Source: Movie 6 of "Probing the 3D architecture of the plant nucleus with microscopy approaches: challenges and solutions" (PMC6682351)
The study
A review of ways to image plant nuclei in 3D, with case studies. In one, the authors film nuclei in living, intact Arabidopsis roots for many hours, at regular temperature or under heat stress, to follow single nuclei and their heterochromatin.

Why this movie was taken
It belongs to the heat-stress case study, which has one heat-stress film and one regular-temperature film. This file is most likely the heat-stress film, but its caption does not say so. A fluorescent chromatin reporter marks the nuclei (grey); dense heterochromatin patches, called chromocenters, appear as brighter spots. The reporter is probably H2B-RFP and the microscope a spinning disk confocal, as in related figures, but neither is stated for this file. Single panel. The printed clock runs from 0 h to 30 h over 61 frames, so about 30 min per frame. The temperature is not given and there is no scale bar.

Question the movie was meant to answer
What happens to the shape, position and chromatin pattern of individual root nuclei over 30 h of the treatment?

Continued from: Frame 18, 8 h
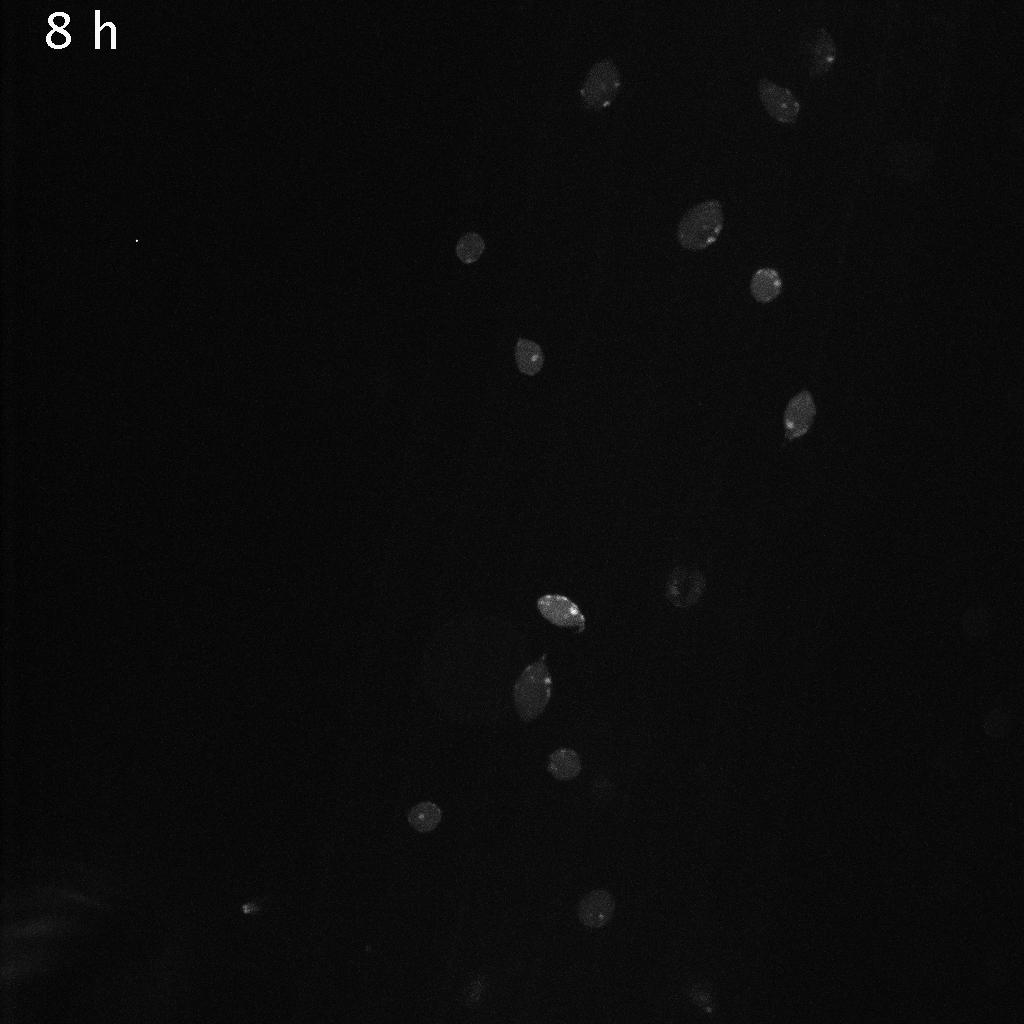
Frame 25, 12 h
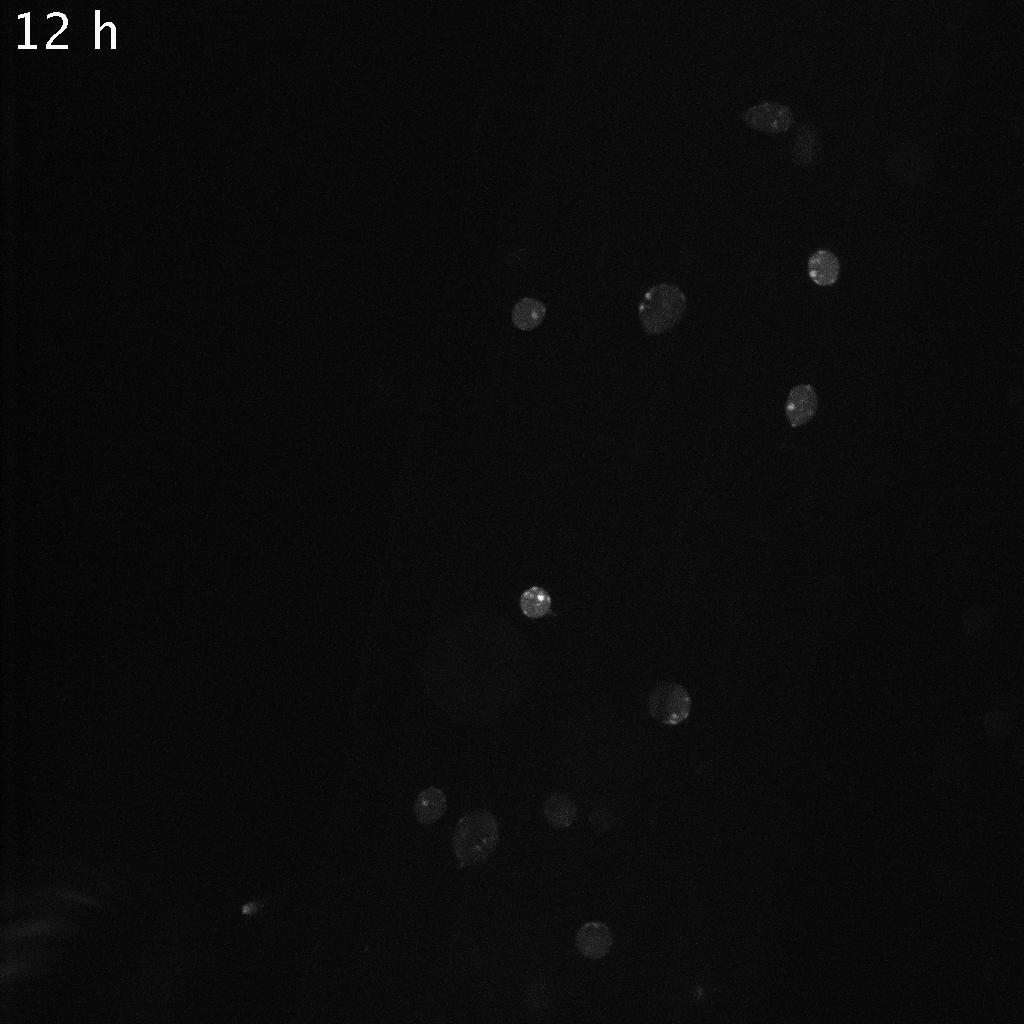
The cells still transport nuclei over long distances at about 12 h, so the treatment has not stopped nuclear motility. The nucleus with two prominent chromocenters ran about five lengths along the root over roughly the first hour, then nearly halted. It later went back about four lengths and has just reversed again. Its pair changed edges repeatedly, passing through mid-profile, yet stayed close together and compact, which fits rolling with heterochromatin held in place. A larger, fainter nucleus lower in the root also ran about four lengths and returned partway.

The nuclei have truly become rounder: their typical length is now about 1.3 times their width, against about twice at 0 h. The paired-chromocenter nucleus went from over three times to about 1.2, and its width grew by more than half, which an end-on view of a spindle cannot produce.

The two bright nuclei are different. They stay local and alternate between round and tailed profiles, looking round near the limits of their short sideways paths and elongated between them, with little change in width. Elongated nuclei circling inside their cells, seen end-on at the side walls, would look like this, so their roundness need not be relaxation.

The side spindle briefly shrank and dimmed, then recovered, favouring a turn or depth shift over chromatin loss. No general chromocenter loosening is visible.

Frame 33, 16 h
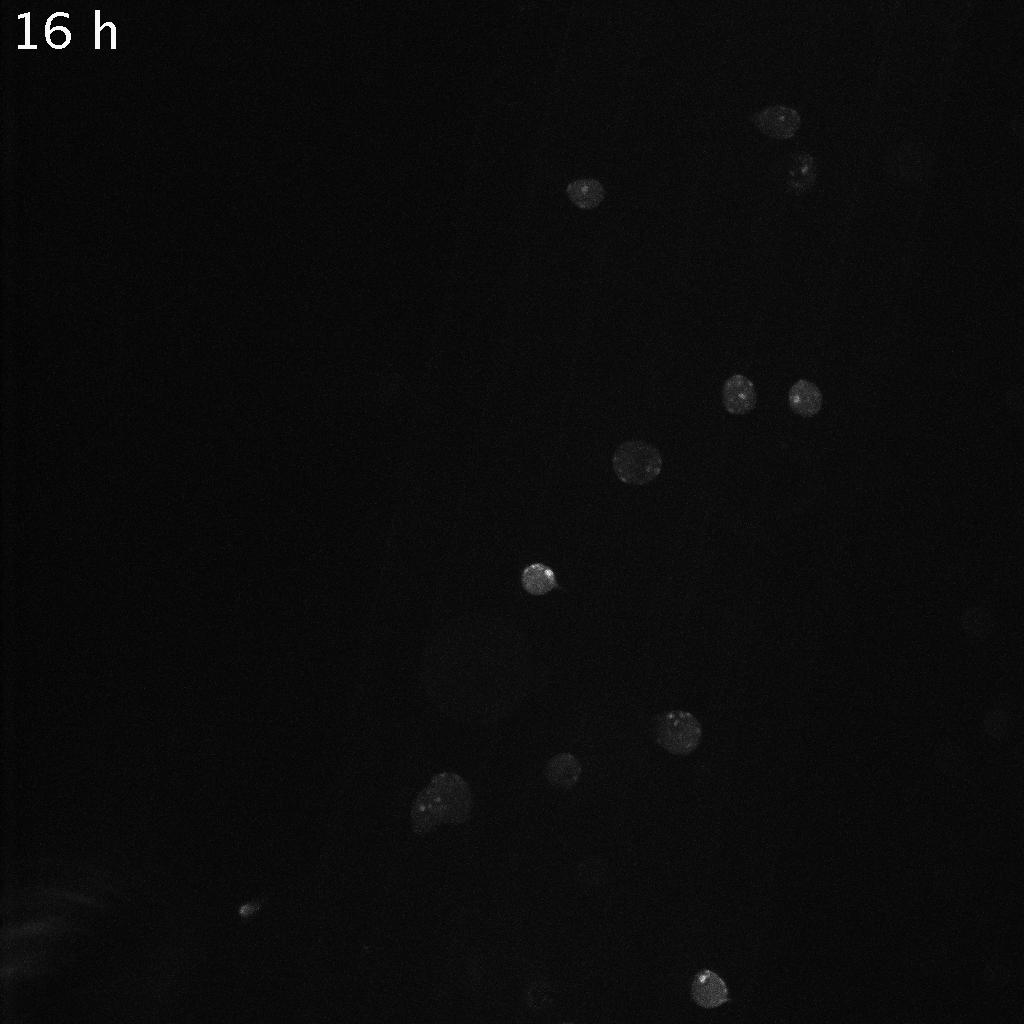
The cells still transport nuclei in opposite directions at 16 h, but runs are slower and the nuclei stay rounder. The bright nucleus at upper right ran about three and a half lengths between about 13 and 15 h, then nearly stopped beside a nucleus that barely moved. The large, dim nucleus, most likely the paired-chromocenter one, made most of its three-length run within half an hour, while a smaller nucleus went about three lengths the other way. The large nucleus now typically moves about a third of its length per half hour, against roughly a length or more before 12 h, so transport is weakening.

Most nuclei now keep round or oval profiles through successive frames, typically only about 1.2 times as long as wide. The large nucleus, once a spindle over three times longer than wide, is almost a disc. Its outline is no smaller than the original spindle's, although a sphere of the same volume would look smaller, so it probably swelled or flattened as it rounded. Lower cytoskeletal tension may contribute, but in other work nuclei keep their spindle shape when actin or microtubules are broken down after isolation [PMC8222917], so a change in the lamina-like layer is equally plausible.

The bright central nucleus again looks tailed while crossing its cell and round near the path's end, its main chromocenter compact.

The lobed profile lower down is two nuclei that passed and overlapped, not fusion or budding. The large nucleus's foci look fainter, but depth or turning could explain that; compact chromocenters persist elsewhere.

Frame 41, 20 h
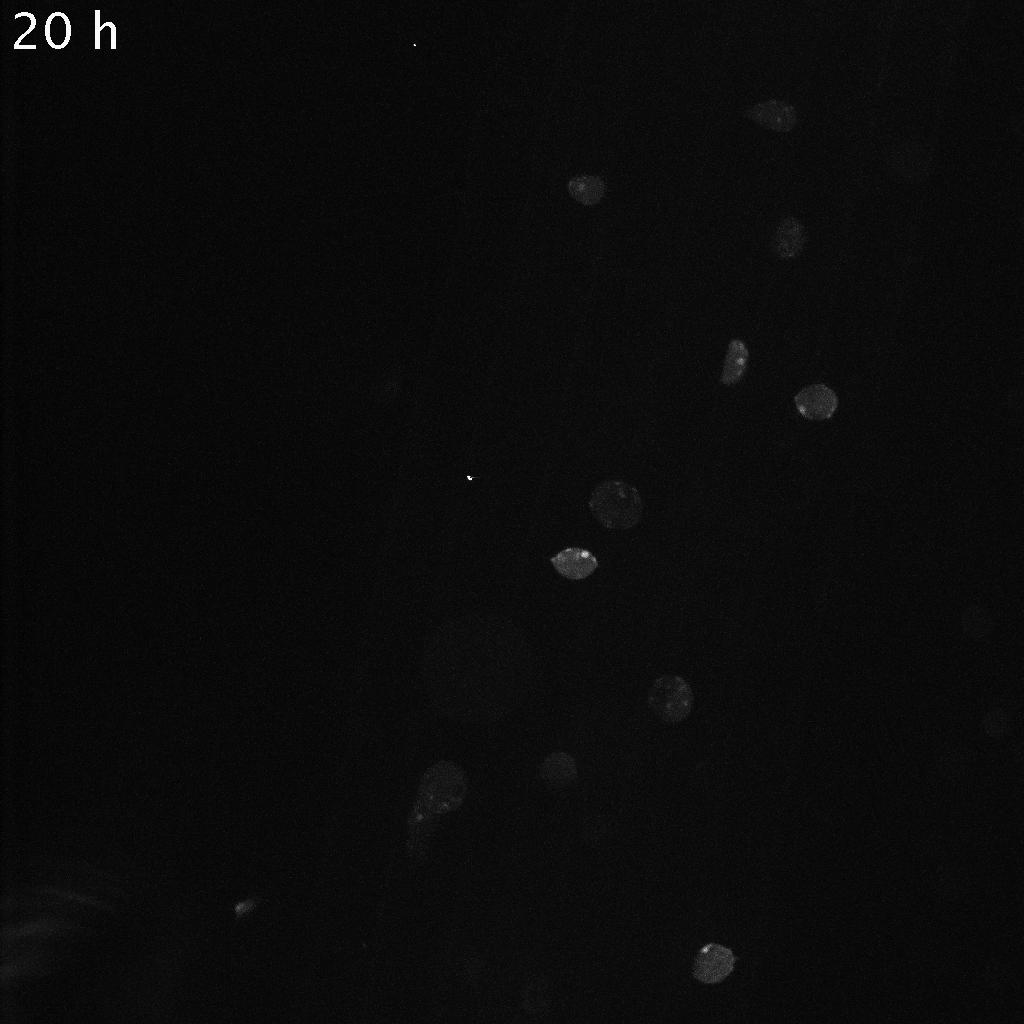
The cells now move their nuclei mostly in short excursions, extending the slowdown suspected at 16 h. The large dim nucleus crept about two lengths down the root over some two hours, then regained about half that distance, most of it within half an hour. The plump, many-foci nucleus below it went the opposite way before partly returning, so drift is not responsible. One nucleus crossed the lower edge, so longer runs have not been excluded.

The bright central nucleus shuttles sideways across its cell, about one nuclear length each way. It looks round at each end of this path and pointed at one or both ends between them, while its width hardly changes. An elongated nucleus circling the cell, seen end-on at the side walls, explains this best, although traction while moving could also draw out its points. Its main chromocenter stays compact. An upper nucleus slowly elongated with little travel, so rounding is reversible even this late.

The lower pair separated and overlapped again, confirming two nuclei. Foci look fainter in several nuclei, including the many-foci one, and the large dim nucleus no longer shows a clear pair. Loosening becomes plausible there, but the diffuse signal also weakened, so depth or bleaching could explain it.

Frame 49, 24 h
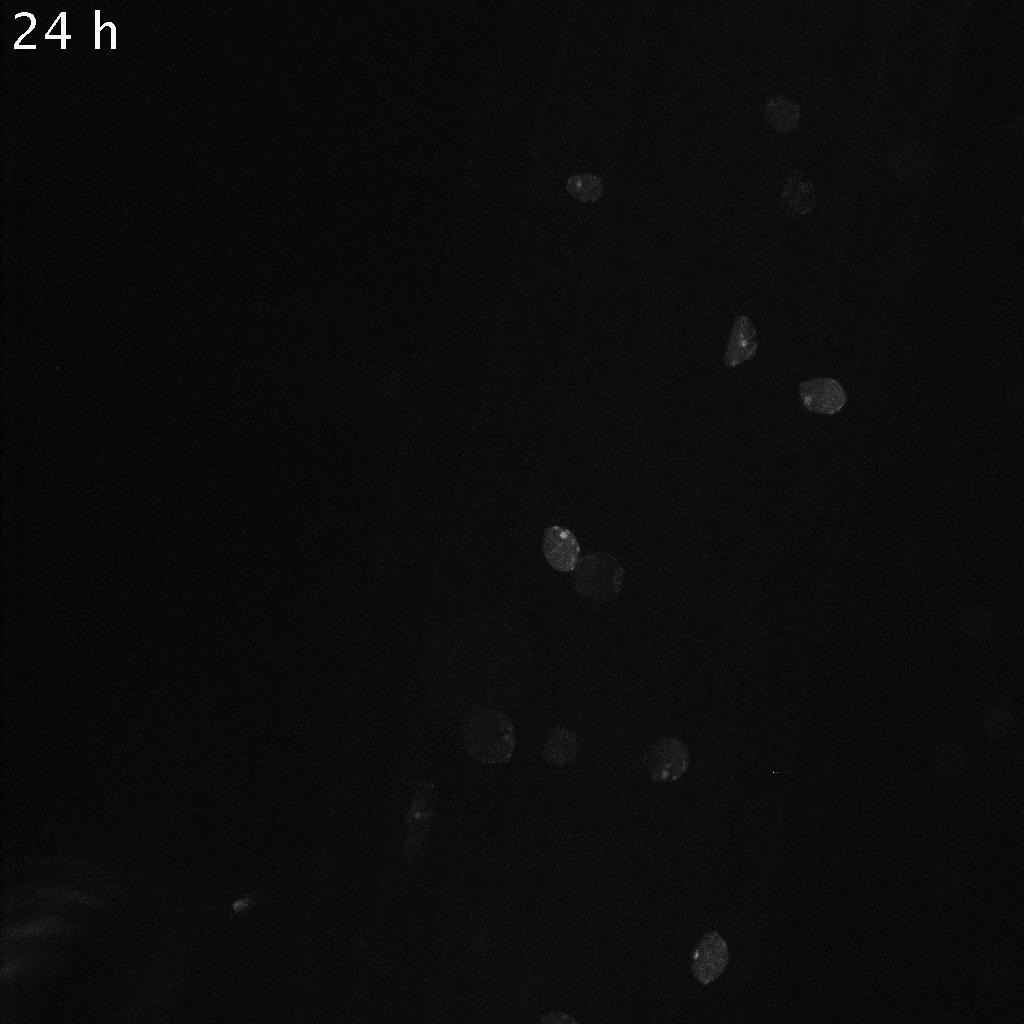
The cells still move their nuclei at 24 h, but those travelling along the root gained only about one and a half lengths over four hours, supporting weaker long-range transport. Pauses persist: the large dim nucleus stayed near its place until about 22 h, then crept down beside the bright central one, while the many-foci nucleus made most of its move within an hour and nearly stopped. The lower dim nucleus went the opposite way and cleared its slender neighbour, so root drift is not responsible. Failing actin-myosin transport or heat stress could slow them. Long exposure to light is less likely alone, since nuclei in the companion 30 h film keep running at this stage.

Sideways movement is also changing. The bright nucleus at the upper right slid toward the root's side by about its own length and returned within some two hours. It brightened and narrowed at the far point, and its main chromocenter swung across and back, as a nucleus following its cell's curve would show. The central nucleus stopped its crosswise shuttling after about 21 h and settled as an oval lying more along the root. The lowest bright nucleus lengthened.

The many-foci nucleus now shows distinct chromocenters crowded at its lower edge, so its earlier faintness was probably view or depth; lasting loosening there looks less likely. The large dim nucleus remains uncertain.

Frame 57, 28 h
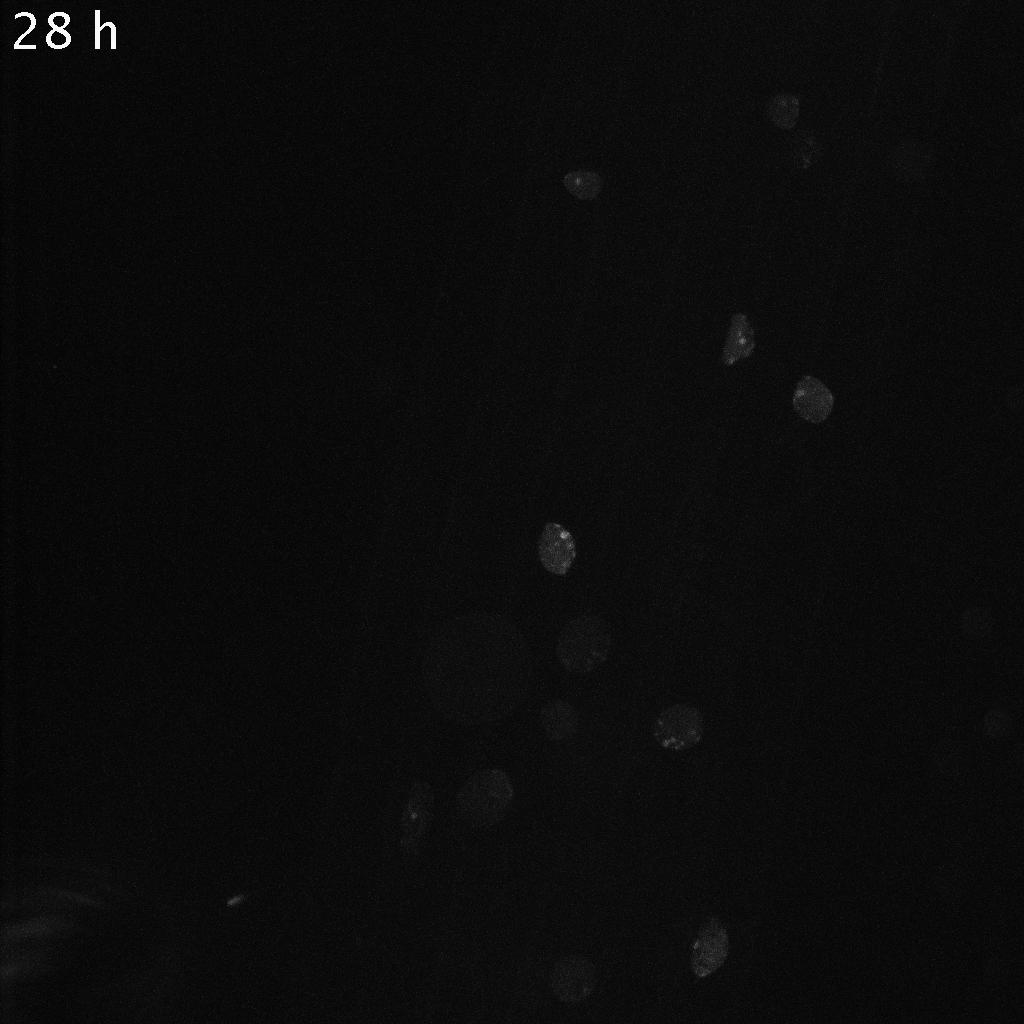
The cells now keep most nuclei nearly in place at 28 h, yet transport has not stopped. The lower dim nucleus first crept up by less than its length, then reversed before about 26 h and travelled roughly two lengths down the root. The large dim nucleus also reversed briefly, gained little more than a length downward and then stalled. The many-foci nucleus moved the opposite way before stalling, so root drift explains neither. A dim nucleus entered across the lower edge and parked within an hour or so, perhaps the one that left earlier.

The bright central nucleus slowly became a longer oval in place, with its main chromocenter still at the same end, suggesting gentle traction without turning.

The many-foci nucleus lost and regained sharp foci within about an hour, supporting a change of view or depth rather than loosening. The reporter keeps fading in several nuclei, probably partly through bleaching, so the large dim nucleus's weak foci remain ambiguous. Distinct chromocenters elsewhere argue against general heterochromatin dispersal.

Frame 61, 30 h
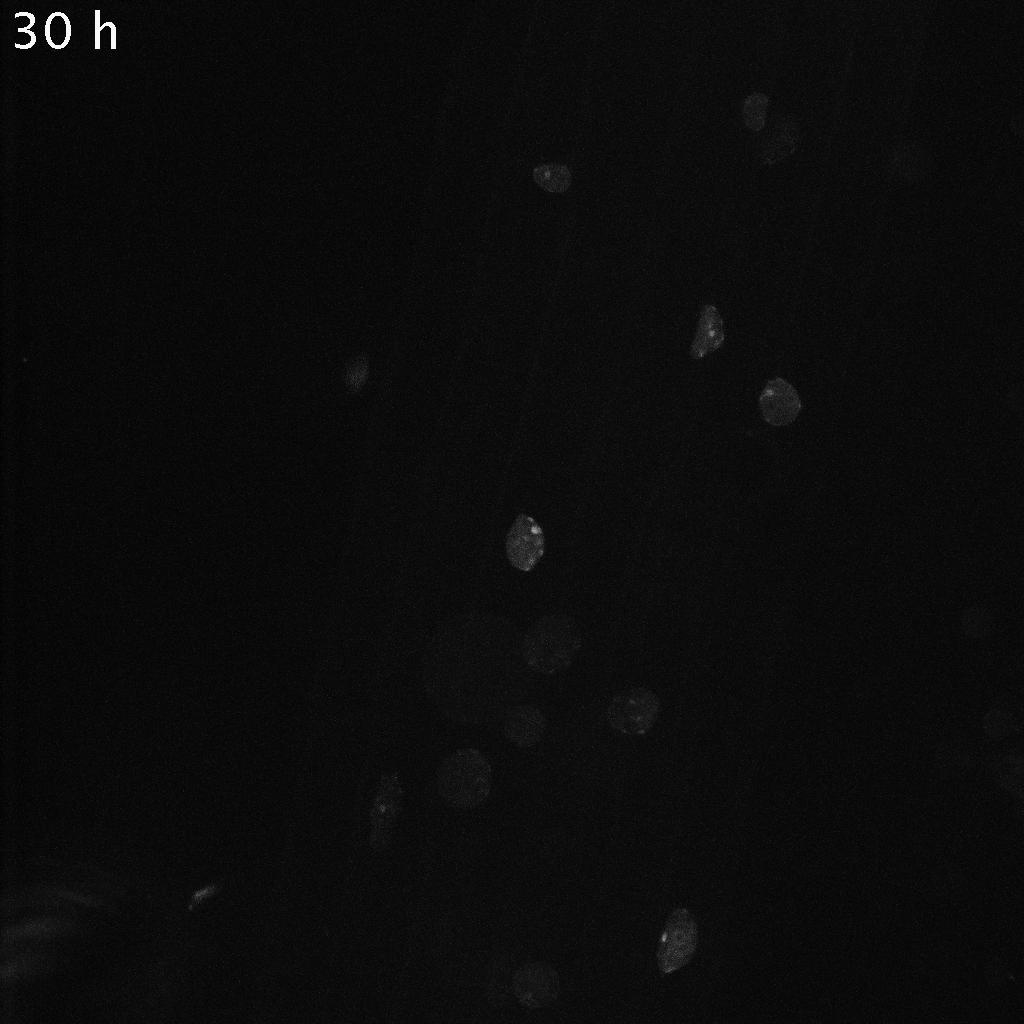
The cells now hold most nuclei nearly in place, and the largest shift belongs to the whole sample. Between about 29.5 and 30 h, nuclei and the root's faint walls moved sideways together by less than a nuclear length. Within that, only weak individual motion remains: the large dim nucleus dipped slightly and returned, and the many-foci nucleus gained under half a length. A nucleus at the root's side, barely visible before, brightened with the common shift, so it was probably brought into the imaged depth.

The same shift brightened several other nuclei, and the lowest one's main chromocenter became about twice as bright at its peak. Part of the late fading and weak foci was therefore focus or depth, not bleaching or heterochromatin loss. The many-foci nucleus's chromocenters spread from its lower edge across its profile, as turning would produce. The central and lowest bright nuclei show compact peripheral chromocenters, the strongest evidence against general dispersal at 30 h. The large dim nucleus remains without a clear pair.

Overall, nuclei became rounder and far less motile, while heterochromatin largely persisted. In the companion 30 h film, presumably at regular temperature, nuclei stay spindle-shaped and mobile throughout, so imaging time alone probably does not cause this. Heat is the likely cause if the labels are right, though only one root is shown for each condition.

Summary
The root's cells keep their interphase nuclei in motion, probably through myosin XI-i pulling along actin, and flexible envelopes let the nuclei deform and recover. At 0 h most nuclei were tapered spindles lying along the root, typically twice as long as wide, with compact chromocenters. Until about 12 h they ran, paused and reversed independently, one covering roughly seven lengths in about an hour near 7–8 h. Some drew out and lost fine tails, as at 2 and 5 h. Chromocenters that changed edge, often keeping their spacing, suggest rolling or flipping with heterochromatin held in place.

Rounding built up from about 5 h, and by 12–16 h typical nuclei were only about 1.2 times as long as wide. From 16 to 30 h runs became shorter and rarer, and by the end most nuclei hardly moved, although a few slowly elongated again. The reporter also faded, partly through bleaching and partly through depth or focus, since several nuclei brightened when the sample shifted at 30 h. No mitosis was seen. Weakened cytoskeletal pulling could explain the slowing. Rounding may also need a change in the lamina-like layer, because in other work isolated nuclei keep their spindle shape when actin or microtubules are broken down, while mutants in either system have rounder nuclei [PMC8222917]. Neither was labelled here.

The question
The movie answers this largely for shape and position. The nucleus with paired chromocenters, followed almost throughout, changed from a spindle over three times longer than wide to a nearly round, broader disc by about 16 h. Its typical half-hour movement fell from a length or more to about a quarter of a length. Other nuclei agree, though elongated ones remained at 30 h; the common shift just before 30 h was the whole sample's. In the companion film, presumably at regular temperature, nuclei stay spindle-shaped and keep running for 30 h. Long imaging alone therefore probably does not cause the change. Heat is the likely cause, but the temperatures are unstated and each condition shows one root.

Chromatin pattern largely persisted: compact chromocenters are clear at 0, 2, 5 and 12 h and in the bright central and lowest nuclei at 30 h. The paired-chromocenter nucleus is the exception, losing its clear pair after about 17 h as it broadened and dimmed. That could mean loosening, depth or bleaching.

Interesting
1. Nuclei grow and lose fine tails that sometimes lead and sometimes trail (1, 3 and 4 h). They could be local tethers or traction points on a soft envelope. The tails are certain, their cause is not. Imaging actin and the envelope together, and comparing myosin XI-i, WIT and CRWN mutants, would test this.

2. Two bright nuclei swing sideways by about a nuclear length and look round near the limits of the swing and elongated between (5–21 h). They probably circle inside their cells and are seen end-on at the side walls, so their roundness is partly a matter of view. Chromocenter pairs that switch edges but stay close likewise suggest rolling with heterochromatin anchored. I am moderately confident, since the views are two-dimensional. Fast 3D tracking of a labelled centromere and the envelope would test both.

3. By 30 h several dim nuclei look broad and round with weak foci, beside oval nuclei with strong chromocenters. Cell types or endoreduplicated nuclei may respond differently, by swelling, flattening or loosening chromatin. Confidence is low because depth and bleaching interfere. Volume measurements with cell-type markers and a bleaching control, in both films, would test it.

